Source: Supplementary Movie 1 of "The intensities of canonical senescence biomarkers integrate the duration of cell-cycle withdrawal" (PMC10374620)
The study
The authors treat MCF10A human mammary epithelial cells with the DNA-damaging drug etoposide (10 μM, 24 h), wash it out, follow single cells' cell-cycle behaviour live, then fix and stain the same cells for markers commonly used to identify senescence.

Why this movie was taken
It shows example cells for the experiment linking live history to staining. Three columns, labelled Fast (cycling), Slow (cycling) and Pred. Sen (predicted-senescent), classes assigned from hours spent with low CDK2 activity; a yellow arrowhead marks the followed cell. Top: greyscale live images, presumably of the CDK2 sensor (nuclear when unphosphorylated, moving to the cytoplasm as CDK2 activity rises). Bottom: that cell's cytoplasm-to-nucleus sensor ratio against hours. Filming covers days 6-10 after washout, about 96 h, one image every 12 min; the clock starts at 0 h. Stains at the end: Hoechst (DNA), LAMP1 (lysosomes), succinimidyl ester (cytoplasm), 53BP1 (DNA-damage foci) and SA-β-Gal (blue-green, colour brightfield). 10× objective; no scale bar given.

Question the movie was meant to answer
How does each cell's CDK2 history over four days compare with its marker staining at the end?

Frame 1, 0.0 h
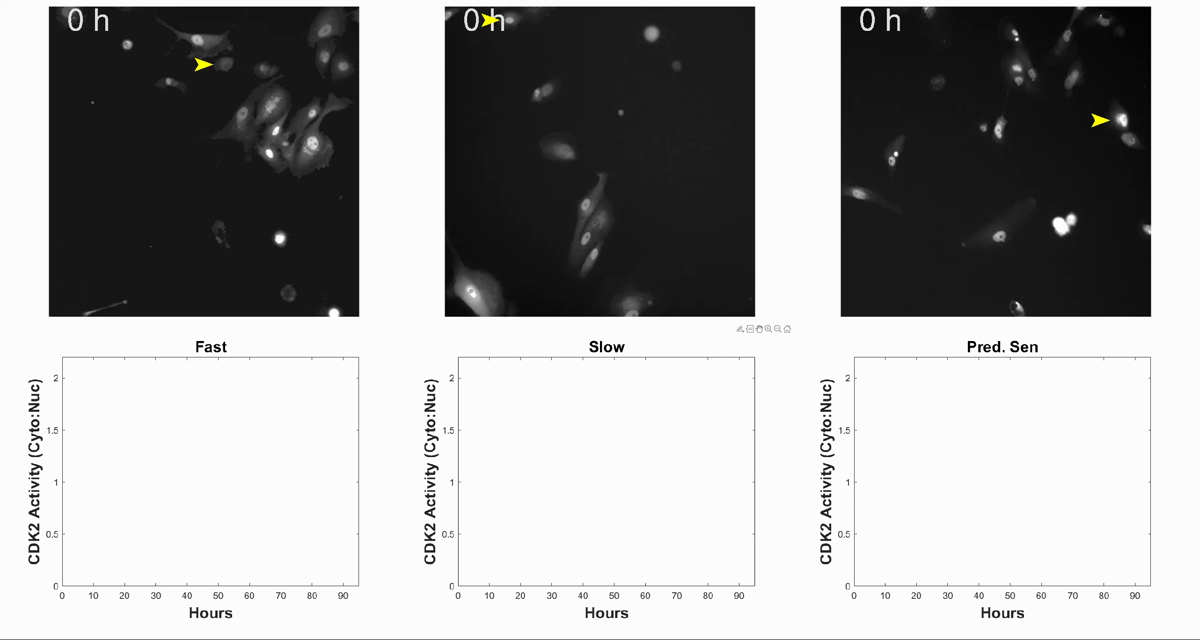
These mammary epithelial cells are six days past etoposide, which traps topoisomerase II on DNA and leaves double-strand breaks, and each now either cycles or stays arrested. In work on this pathway, damage activates p53, which induces p21; p21 blocks cyclin E/A-CDK2, so cells stop before S phase, and in etoposide-treated MCF10A some instead leave the cycle from G2 without dividing (PMC12132365). Cells that repair or tolerate the damage can lose p21, regain CDK2 activity and divide. The sensor, presumably what the live images show, reports this: it sits in the nucleus when CDK2 is low and is exported as CDK2 phosphorylates it. The experiment asks whether four days of that history match the lysosomal, damage and SA-β-Gal staining at the end.

At the start, many cells hold the sensor in bright nuclei, often with dark gaps that are probably nucleoli, consistent with low CDK2 activity. The predicted-senescent cell has a strongly nuclear signal, while the fast cell is small and dim with little contrast between compartments; the slow cell lies too close to the field edge to judge. The cells are sparse and several are widely spread, as expected after damage, and the very bright round bodies are probably dying or detached cells. A single time point cannot separate lasting arrest from an ordinary G1 or temporary quiescence, and the activity traces are still empty.

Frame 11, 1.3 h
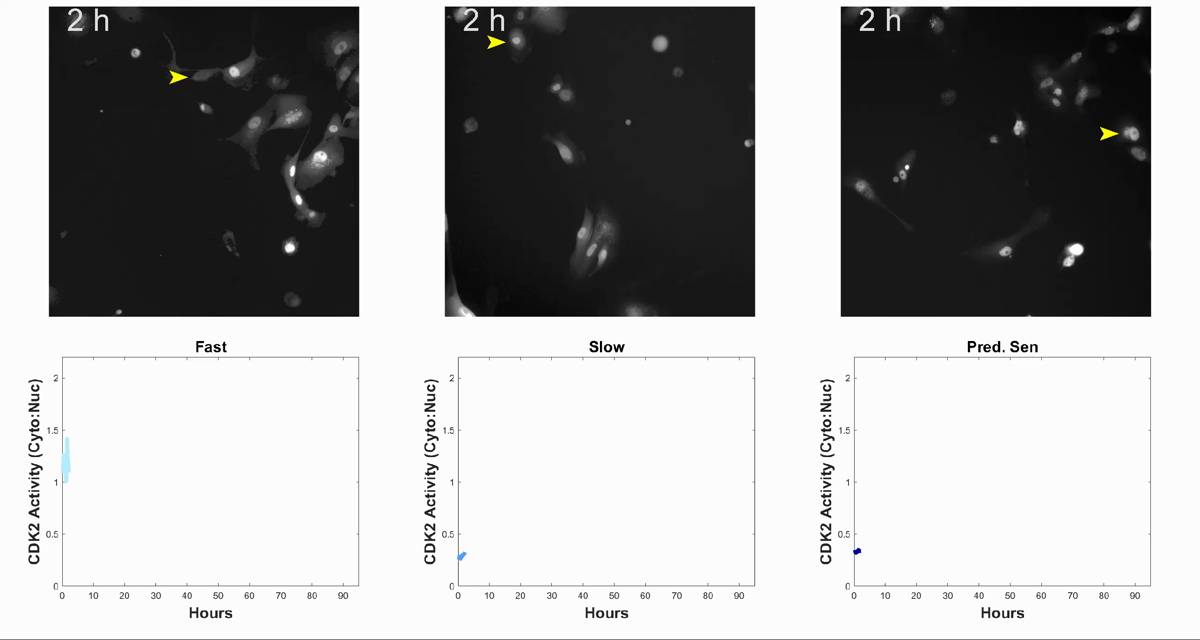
The fast cell already has active CDK2, while the slow and predicted-senescent cells keep it low. By 2 h on the movie's clock, the fast cell's ratio ranges between about 1.0 and 1.4, matching its weak compartment contrast. In other CDK2-sensor studies, such values accompany S or G2, so this cell has probably escaped the p21 block. Its jagged trace is probably measurement noise in a dim cell, because kinase activity is unlikely to swing so far within minutes.

The slow cell, now clear of the field edge, holds sensor in its nucleus at roughly 0.3, much like the predicted-senescent cell at about 0.33. Low CDK2 at this moment therefore cannot separate a pause from lasting arrest; only duration can. The fast cell also elongates and crawls past a bright-nucleus neighbour, whereas the predicted-senescent cell barely moves, though motility is not evidence of cell-cycle state. None of the three followed cells visibly divides.

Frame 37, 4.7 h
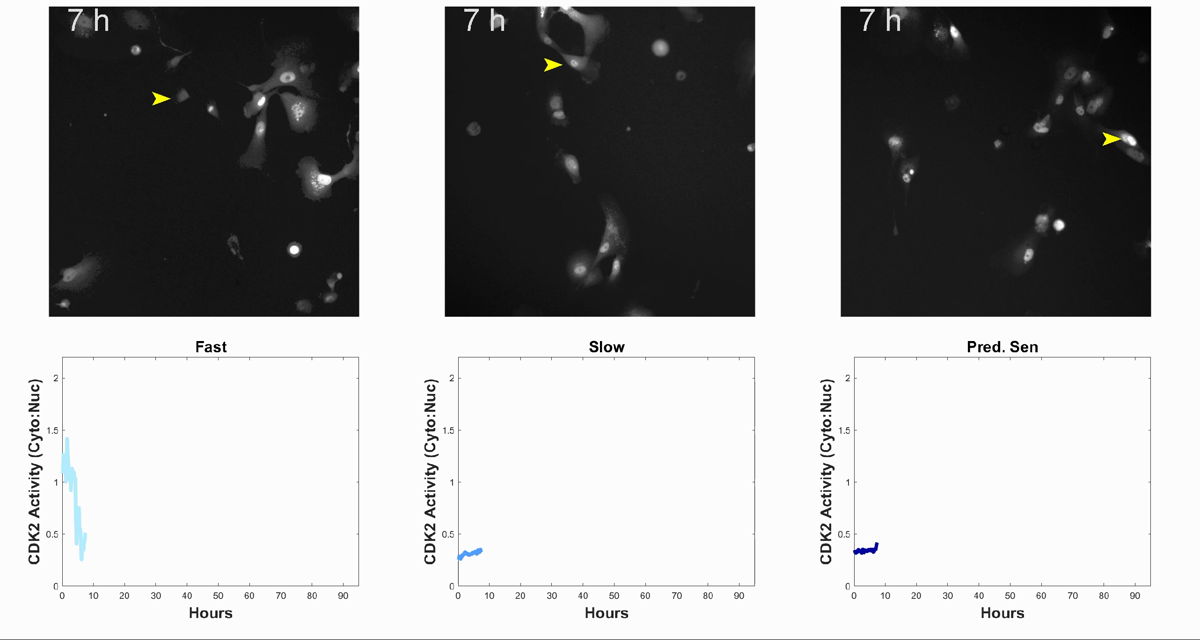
The fast cell divides and resets its CDK2 activity. It rounds up, bright and without a visible nuclear boundary, at about 4.4 h on the movie's clock; smaller bodies then separate against a neighbour's long process, and two daughters are clearly apart by 6 h. The sensor ratio, near 1 until about 4 h, falls to roughly 0.4 within about an hour, dips to about 0.25 and stands near 0.5 by 7 h. This fits mitotic exit, when the anaphase-promoting complex destroys cyclin A and phosphatases strip the sensor, returning it to newly formed nuclei. The brief rebound during the fall comes while the daughters touch each other and the neighbour, so it is probably mixed signal. The followed daughter is small and compact. A p21-driven exit from G2 without division is excluded for this cell. Whether CDK2 now climbs will show if the daughter recycles.

The slow cell creeps from about 0.28 to 0.35, still low, alongside a large spread neighbour. The predicted-senescent cell stays near 0.33; its last uptick to 0.4 is too brief to count as re-entry, and its nucleus remains bright.

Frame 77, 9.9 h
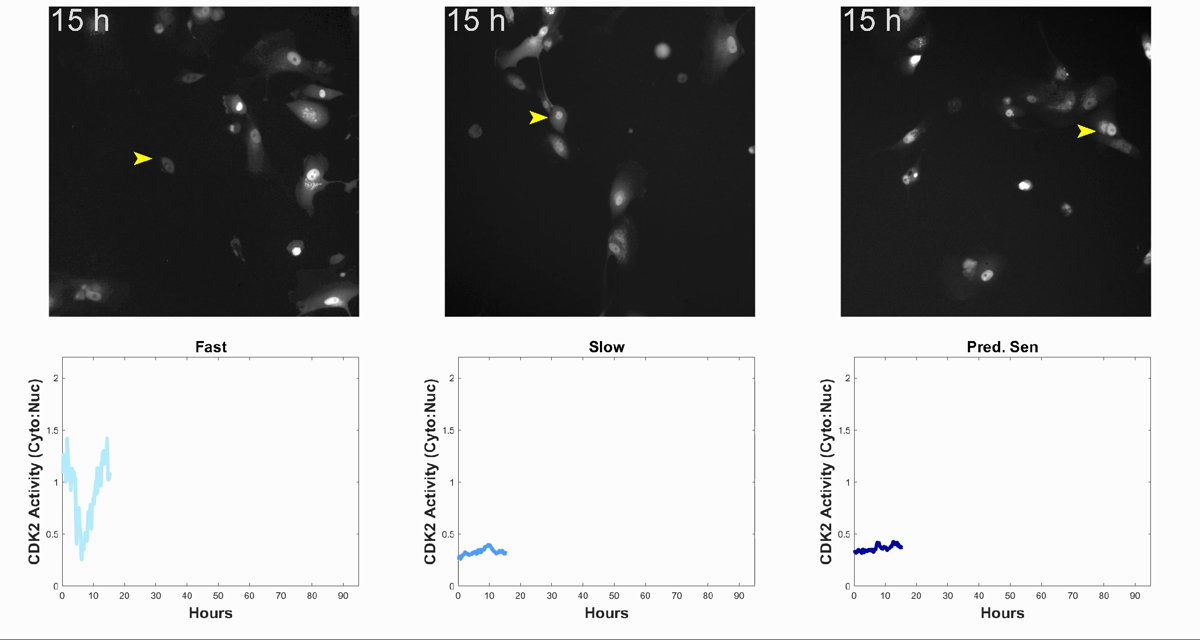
The fast cell's daughter has gone straight back into the cycle. From a trough near 0.25 at about 6 h, its sensor ratio climbs to 1 by roughly 11 h and peaks near 1.4 at 14 h, before dropping to about 1.05. The last drop is within this dim cell's noise, since the cell remains flat with a darker nucleus and does not round. In undamaged MCF10A cells, CDK2 that builds soon after mitosis marks daughters bypassing quiescence, and S phase begins at a ratio near 1 (PMC5608403), so cyclin E/A-CDK2 has probably outrun any inherited p21. The division itself shows that the mother's damage, if any remained, did not hold her in G2. The daughter keeps crawling and spends about 12 to 14 h touching another cell before leaving it.

The slow cell edges up to about 0.4 near 10 h, then slips back to 0.32, so CDK2 never takes off; whether that was an aborted start or drift is unclear. It stays motile, with a bright nucleus. The predicted-senescent cell wavers between 0.33 and 0.42, still low. After 15 h, the two remain indistinguishable by CDK2.

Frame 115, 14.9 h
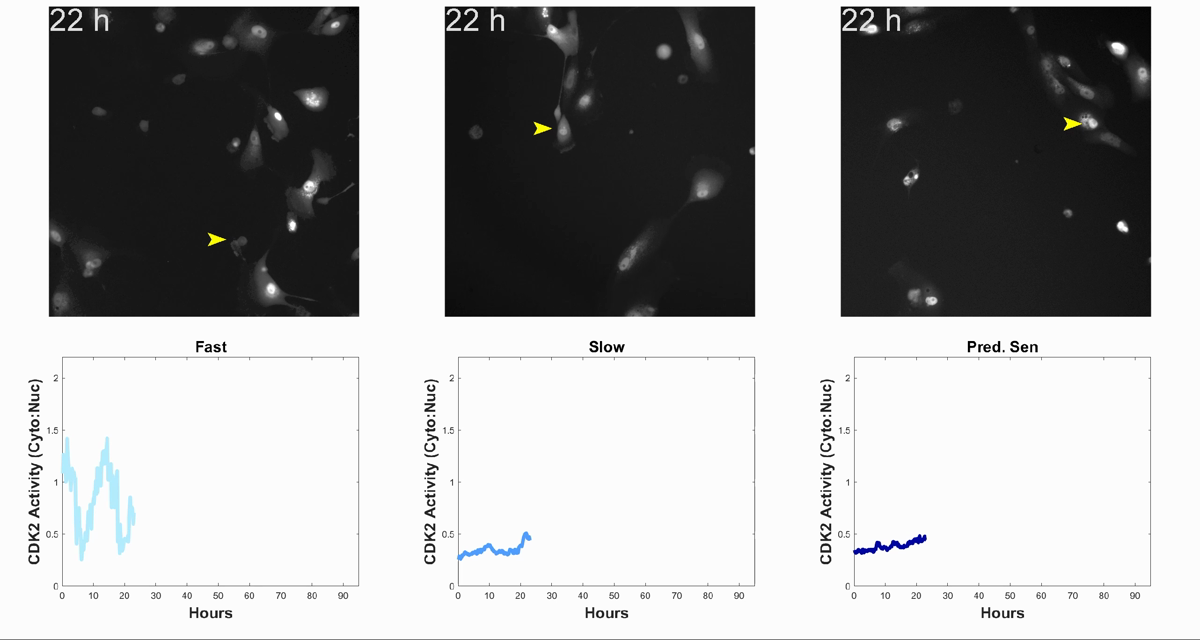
The fast cell completes another cycle and divides. It contracts to a bright sphere at about 17.6 to 18 h on the movie's clock; by 18.4 h two equal daughters are joined by a narrow bridge, and they draw apart by about 19 h. Its sensor ratio falls unevenly from about 1.4 at 14 h to 0.3-0.4 by 18-19 h, as expected when CDK2 substrates are dephosphorylated at mitotic exit. About 13 h separates this division from the last, a brisk cycle for MCF10A, so neither residual damage nor inherited p21 delays this lineage noticeably. The followed daughter's rise to about 0.85, then 0.65, coincides with its meeting a small, granular, two-lobed neighbour, so renewed CDK2 activity is uncertain.

The slow cell breaks its plateau near 19 h, climbing from 0.33 to 0.5 before slipping to 0.46. This could begin G1 re-entry, but it crawls among neighbours whose signal may contaminate the ratio. The predicted-senescent cell drifts to about 0.46 with its nucleus still bright; a gradual rise this small is not re-entry, and CDK2 level still barely separates the two.

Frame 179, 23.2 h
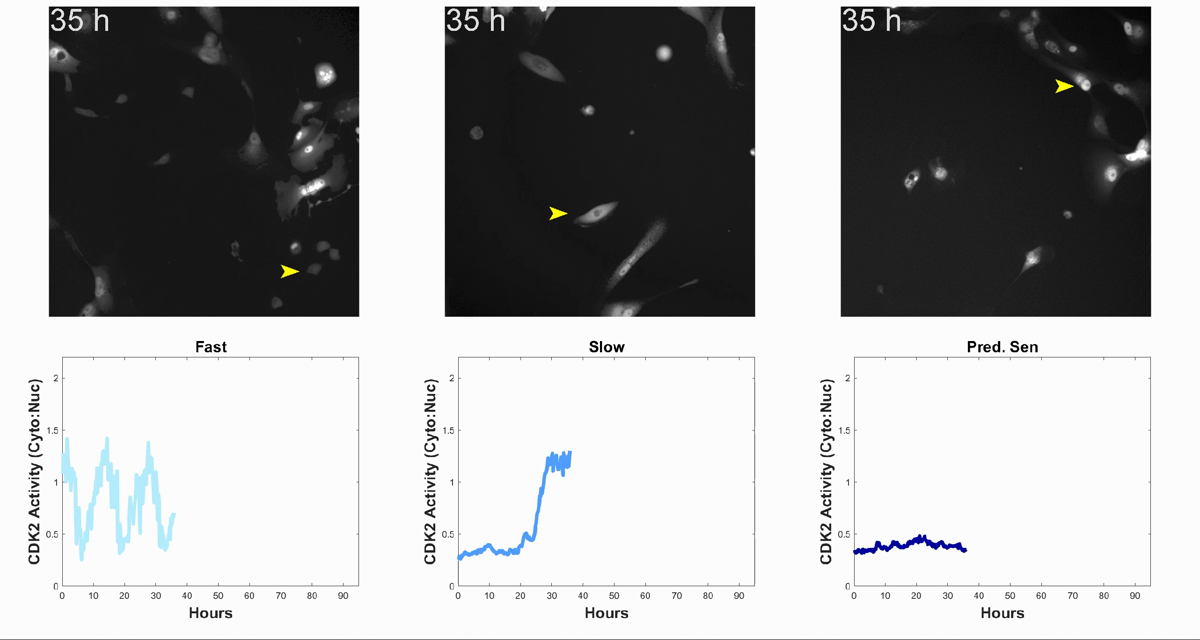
The slow cell has left its arrest and re-entered the cycle, so at least a day of low CDK2 after damage was reversible. After a brief dip near 24 h, its sensor ratio climbs from about 0.45 to 1.2 by 29 h, then holds at 1.1-1.3. The cell is now isolated with its nucleus darker than its cytoplasm, so neighbour contamination cannot explain the rise. Such a steep climb probably reflects p21 falling below the level that restrains cyclin E-CDK2, with positive feedback completing the switch. The plateau fits S or G2, but this cell has not divided.

The fast cell divides a third time. Its ratio peaks near 1.4 at about 28 h; the cell rounds at about 31.2 h and is two daughters by 31.6 h, and the ratio is 0.3-0.4 by 33 h before rising again to 0.7. Its divisions stay about 13 h apart, as regular as in a cell free of checkpoint arrest.

The predicted-senescent cell's earlier drift reverses, from 0.46 to 0.35, with its nucleus still bright. CDK2 stays off, and duration finally separates it from the slow cell.

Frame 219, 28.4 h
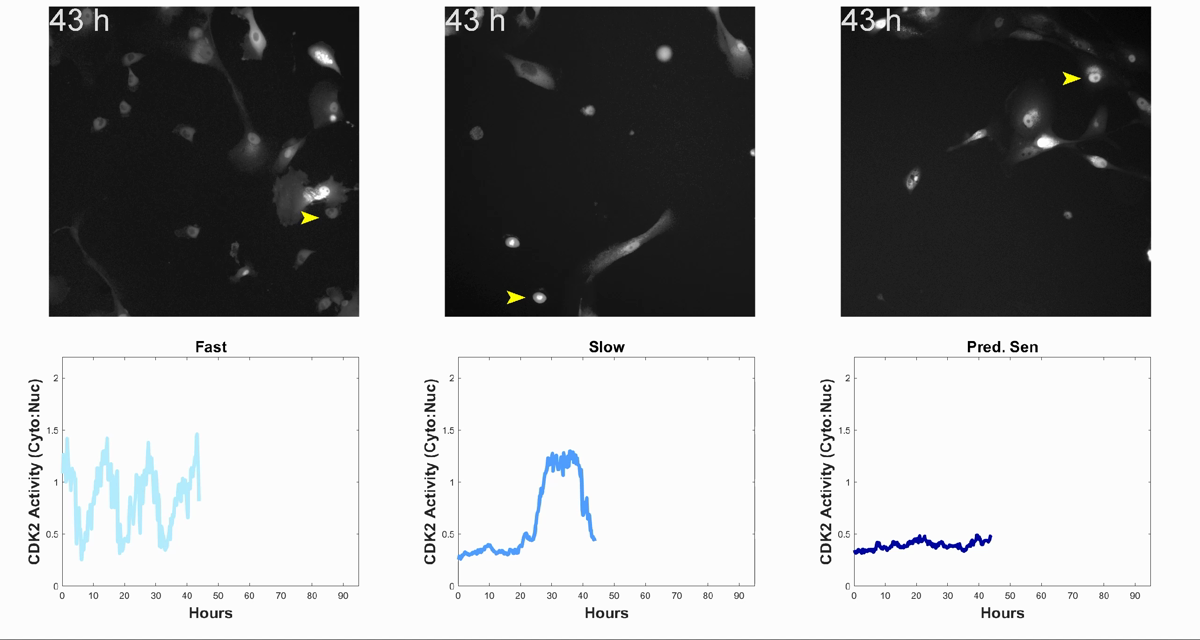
The slow cell completes mitosis, so its re-entry was a productive cycle and not an aborted start. After about 10 h at a ratio of 1.1-1.3, presumably covering S and G2, it retracts and rounds by about 39 h on the movie's clock and stays spherical for roughly an hour, somewhat longer than the fast cell's mitoses. Two adjoining daughters are visible by 40 h, and they have crawled apart by 43 h, both with bright nuclei. The ratio falls from 1.3 to 0.45, as expected when cyclin A is destroyed, phosphatases win and sensor re-enters the new nuclei; while the cell is round, envelope breakdown makes the value unreliable. Inherited damage could induce p21 in the daughters, so whether the tracked one pauses or recycles is open.

The fast cell climbs to about 1.45 near 43 h in its fourth monitored cycle. Its sudden drop to 0.85 comes beside a bright, spread neighbour while the cell is still flat with a dark nucleus, so this is probably contamination and not mitosis.

The predicted-senescent cell wavers between 0.38 and 0.48, nucleus still bright, with no sustained re-entry.

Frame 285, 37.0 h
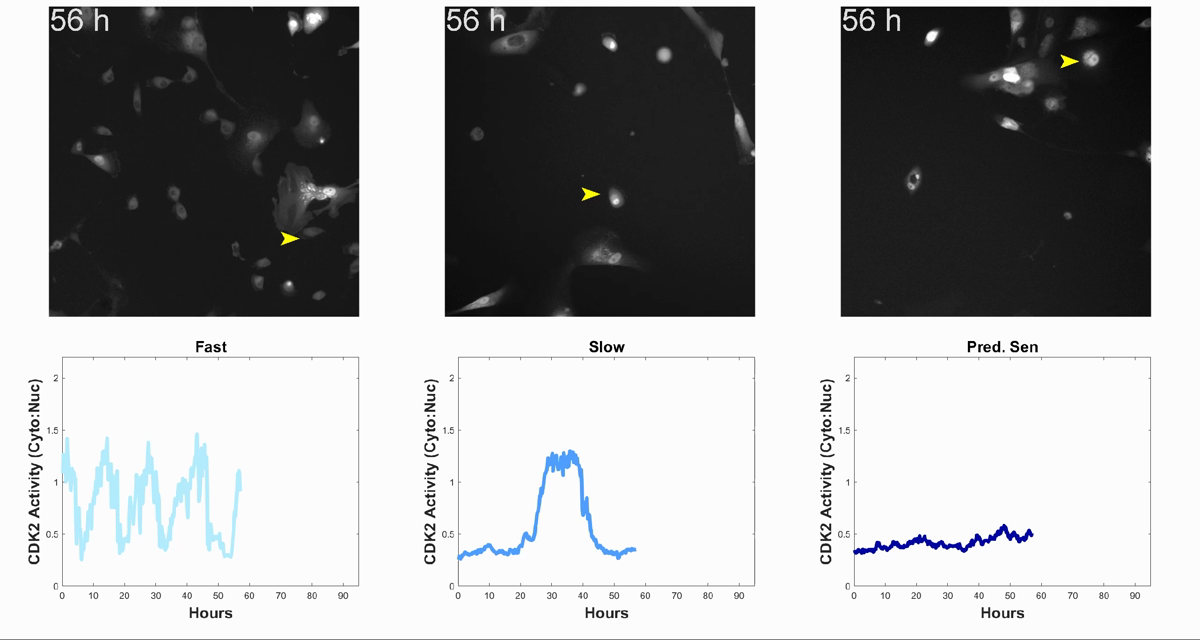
The slow cell's daughter has dropped into a low-CDK2 state instead of recycling. Its sensor ratio settles from 0.45 to about 0.3 by 50 h on the movie's clock and stays near 0.35 at 56 h, roughly 16 h after mitosis, while it crawls with a bright nucleus. When the two sisters meet again near 48 h both nuclei are bright, so low CDK2 is at first shared. Residual or replication-acquired damage passed through mitosis probably induces p21 in the daughter. Thus a completed division does not erase the tendency to arrest, and this pause could again be reversible.

The fast cell divides a fourth time: it rounds at about 46.4 h, forms a pair by 46.8 h and the daughters part by about 47.6 h, as the ratio falls to about 0.35. Its dip at 43 h was transient, so noise or contamination likely explains it. CDK2 then stays at 0.3-0.5 for about 7 h, longer than before, suggesting a brief pause in the followed daughter. The jump to about 1 near 55 h is unusually abrupt and occurs beside the large spread neighbour, so re-entry is only tentative.

The predicted-senescent cell reaches 0.57 near 48 h, then eases to 0.45-0.5, nucleus still bright: perhaps leaky CDK2 activity, but no switch.

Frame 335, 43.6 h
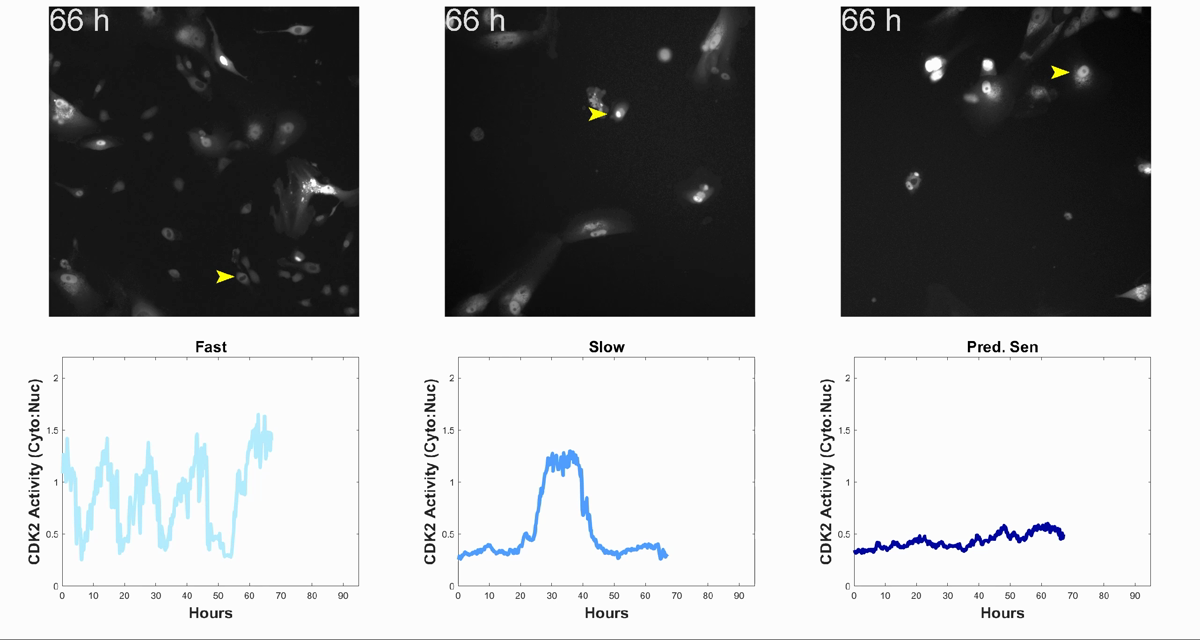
The fast cell's pause was reversible: CDK2 is fully active again, so the tentative re-entry near 55 h now looks real. Its sensor ratio climbs from about 0.9 to 1.5 by 61 h, peaks near 1.65 and stays at 1.3-1.5 through 66 h, and its nucleus is plainly darker than its cytoplasm. The rise persists after the cell crawls clear of the bright, spread neighbour, so contamination cannot explain it. It is probably in S or G2, still undivided about 20 h after its last mitosis; the pause has lengthened this cycle beyond the earlier 13 to 15 h.

The slow cell's daughter stays arrested about 27 h after mitosis. It reaches only 0.4 before slipping to 0.3, its nucleus bright, consistent with p21 still restraining CDK2. A large spread cell nearby appears binucleate, perhaps from failed cytokinesis after damage.

The predicted-senescent cell drifts to 0.6 near 62 h, its highest yet, then falls back below 0.5. Over the same hours its perinuclear signal opens from a compact cap into a wider halo, probably as the cell flattens, so part of the drift may come from shape. If it is CDK2 leaking, it does not trigger the self-reinforcing switch, though a low ratio still cannot prove permanence.

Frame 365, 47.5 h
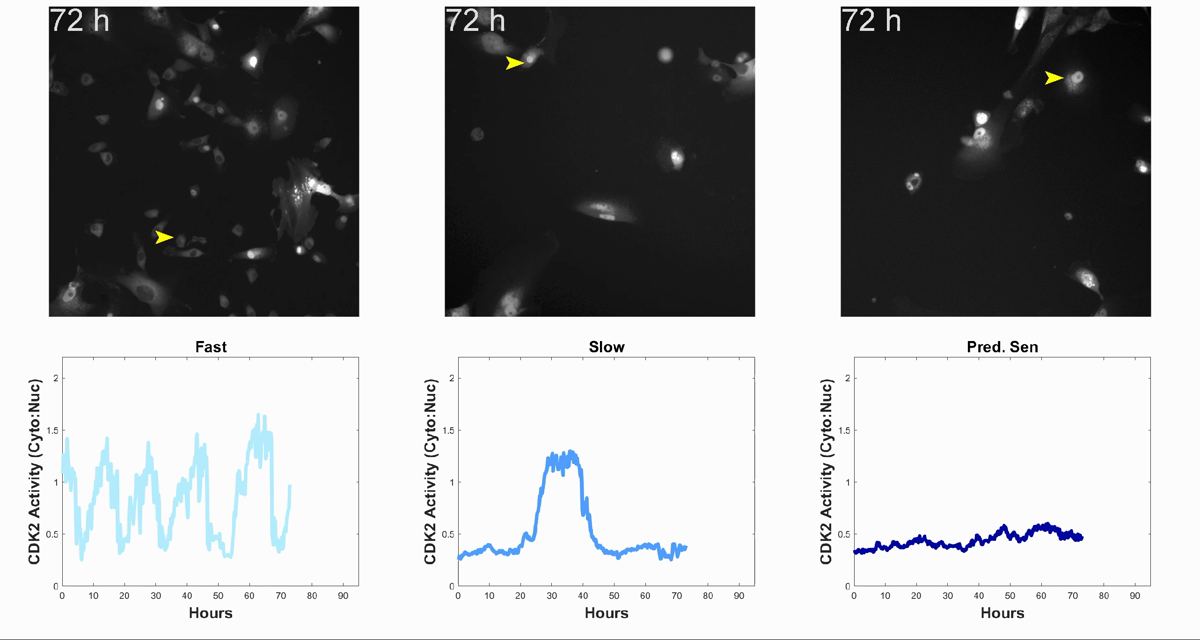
The fast cell divides a fifth time and begins the next cycle without repeating its long pause. It rounds at about 67.2 h on the movie's clock and is two daughters by 67.6 h, as its sensor ratio plunges from about 1.45 to 0.35; the followed daughter then climbs to about 0.95 by 73 h. This division comes some 21 h after the last, so the earlier 7 h of low CDK2 delayed this lineage without changing its fate. The quick rise suggests little inherited p21, although the daughter overlaps neighbours near 70 to 72 h, which may inflate individual points.

The slow cell's daughter remains low in CDK2 about 33 h after mitosis, flickering between 0.27 and 0.4. It crawls past a speckled neighbour and up to a cell with a very large nucleus, so arrest does not hinder its motility. The predicted-senescent cell settles near 0.46, nucleus still bright, so its peak near 62 h led nowhere. Two bright, rounded neighbours elongate and move apart, so not every bright round body is dying.

